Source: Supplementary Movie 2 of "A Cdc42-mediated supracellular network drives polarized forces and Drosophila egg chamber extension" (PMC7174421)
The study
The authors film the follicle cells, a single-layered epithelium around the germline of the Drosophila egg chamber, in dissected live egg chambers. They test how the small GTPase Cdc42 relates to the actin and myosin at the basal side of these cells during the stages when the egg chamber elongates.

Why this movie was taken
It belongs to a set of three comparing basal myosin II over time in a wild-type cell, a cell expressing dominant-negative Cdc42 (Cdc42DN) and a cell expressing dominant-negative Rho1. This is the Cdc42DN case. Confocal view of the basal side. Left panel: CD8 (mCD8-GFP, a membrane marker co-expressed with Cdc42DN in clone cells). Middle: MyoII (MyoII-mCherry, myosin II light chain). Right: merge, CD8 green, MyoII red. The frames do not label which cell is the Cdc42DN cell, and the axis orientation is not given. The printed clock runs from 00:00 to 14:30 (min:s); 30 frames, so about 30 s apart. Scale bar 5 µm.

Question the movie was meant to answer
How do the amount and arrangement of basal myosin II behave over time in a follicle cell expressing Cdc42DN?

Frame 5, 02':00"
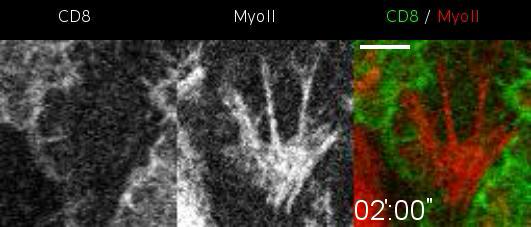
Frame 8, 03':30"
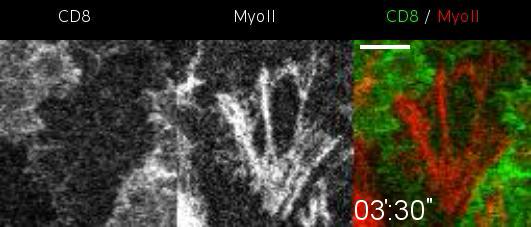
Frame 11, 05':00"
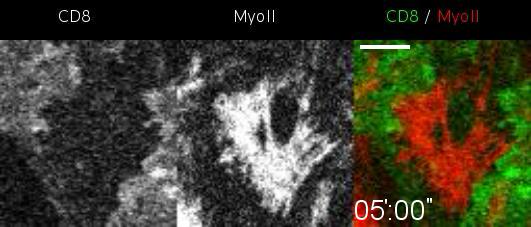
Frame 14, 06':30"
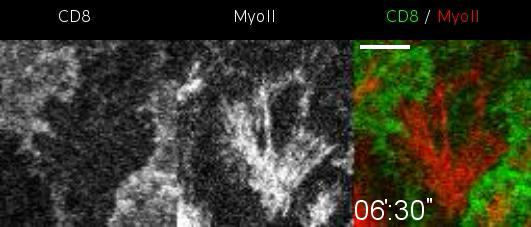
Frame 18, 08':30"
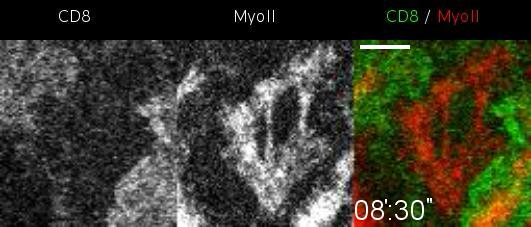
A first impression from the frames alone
Myosin II loading may travel round the myosin-poor patch as a re-entrant wave. Seen: the regions brighten in a similar cyclic order each time. First cycle: hub high at 0:00-1:00, distant thin arm clear at 1:00-1:30, curved far strand at 3:00-3:30, thick arm compact at 3:30-4:00, hub again at 4:30-5:00. Second: hub at 5:00-5:30, distant arm at 7:00-7:30, far band at 8:00-8:30, thick arm at 8:30-9:00, hub at 9:30-10:00. Third: hub at 10:00-10:30, straight distant arm sharp at 11:00-12:00, far band at 12:00-13:00, side mass and hub at 13:30-14:30. The notes report only 'far end before hub'. Inference: instead of independent local pulses, activation may circulate round a non-excitable hole, so the period would be the circuit time. Established: excitable Rho and actomyosin systems can carry waves, and waves can pin to obstacles. With 30 s sampling and overlapping bright phases, this is a hypothesis only.

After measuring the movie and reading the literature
Myosin pulses nearly together, not circling a hole
In the one fly follicle cell filmed with a hole in its basal myosin mesh, the myosin brightens and fades largely together on all sides, and nothing measured shows it travelling round and round the hole.

First, what could not be tested: there is one cell with a hole and three cycles at 30 s sampling, and no reporter of Rho1 or ROCK. Mechanism is therefore inferred, and one surviving hint, a far-end lead, partly failed its control.

Basal myosin II in follicle cells is known to rise and fall every few minutes. The first reader proposed that in this cell the activation circulates round a large myosin-poor patch, so that the period is the time of one circuit.

The cell does oscillate, with a period of 4.6 min round the patch. Two neighbours do not follow it, so it is not a scaling fault, although slight defocus in frames 5-6 and 23-24 may deepen two dips.

The circulation fails its own test in this cell. A re-entrant wave must advance by a full cycle round the loop. Net winding is zero in all 2000 bootstraps on ring means and 1981 of 2000 on ring maxima, and in 21 of 22 short windows, the exception being one window of ring maxima. The in-phase mode holds 53-57% of band power; the opposite rotating modes are small and nearly equal. The claimed order appears in one of three cycles. The test finds an added wave reliably when at least 70% of the signal rotates, but misses more than half at 50%, so a minor rotating part is not excluded.

The far end leads the hub by about 0.9 min in phase, in three of three cycles by region mean. Counting only the brightest pixels, which discounts how full each region is, the lead holds in two of three or one of three, and the correlation is low. Thickening of the far band and shrinkage of the hub probably contribute. I no longer treat this lead as shown.

One wild-type cell without a patch has a similar 5.1 min period and is more tightly in phase (coherence 0.97 against 0.78; end-to-end lag 0.15 min). A patch is thus not needed for such a period. The looser timing here counts against calling the pulse strictly synchronous.

The source paper plots the whole-cell trace and period distributions, not timing within the cell; supplementary Figs 3 and 8 add only stills and ratios. The nearest opened paper, PMC5865161, reports inward ROCK flow with myosin about 1 min behind.

The central cell's CD8 is low, and wild-type neighbours of clones are also affected, so its genotype is uncertain.

Verdict: an ordinary, roughly in-phase oscillation; a dominant re-entrant wave is not supported.

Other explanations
1) Dominant re-entrant wave round the hole. For: cycle 2 order; one of 22 windows winds. Against: winding 0 overall, order wrong in cycles 1 and 3, left and right in phase, similar period in a wild-type cell without a hole. Likelihood 0.03. A weak rotating part (under about half) is not excluded; nothing positive supports it, since opposite rotating modes are nearly equal.
2) One-way front from far end to hub. For: 0.91 min phase lag; 3/3 cycles on box means. Against: 2/3 and 1/3 on brightest pixels, low correlation, hub also reaches a cell edge. Likelihood 0.2.
3) Shape change mimicking order: far band appears and thickens, hub shrinks. For: the delay shrinks when filling of the box is discounted. Against: cycle 2 delay survives (1.4 min on both bright-pixel measures). Likelihood 0.5 as a contributor.
4) Independent local pulses. For: lower coherence than wild type. Against: most sectors correlate 0.4-0.8 with the rest at zero lag. Likelihood 0.1 as main account.
5) Focus or display. Neighbours do not follow and winding is unchanged without the suspect frames. Likelihood 0.05 as main account.

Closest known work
Nearest, PMC5865161 (passages opened): same cells and oscillator; ROCK starts at the junction and flows inward, Myo-II follows by about 1 min, and a model predicts an edge-to-centre kinematic wave. Differs: centripetal, no hole, no circulation. Left as new: at most a weak one-sided delay in one cell.
PMC5399299 (passages opened): cell-cell adhesion sets where ROCK and MyoII oscillate; no order round a loop in those passages.
PMC4759631 (passages opened): myosin phosphatase controls basal oscillation; no within-cell wave there.
PMC10659369 (passages opened): RhoGEF/RhoGAP-dependent waves in nurse cells, and spiral waves in embryos; Zipper::GFP in follicle cells showed no waves.
PMC4764807, PMC5434080 and PMC8479871 (not opened, search openings only): pinned waves in heart tissue and amoeboid membranes. No re-entrant myosin wave in follicle cells was found in 6 searches.

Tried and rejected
Angle-time map as ring mean and ring maximum; winding at three periods, by bootstrap, by 10-frame window and without defocused frames; synthetic rotating waves in both directions and at graded strength; half-rise and half-fall order; bright-pixel control for shape; end-to-end lags in the wild-type cell. Automatic hole outlines leaked across the thin right strand, so a smoothed hole centre was used. Movies 3-5 gave poor periodic fits (R2 0.18-0.45) and are not used as evidence. Movie 10 is a 1 min ablation. My earlier statement that the far-to-hub lag is shown in three of three cycles is withdrawn: it depends on the measure.

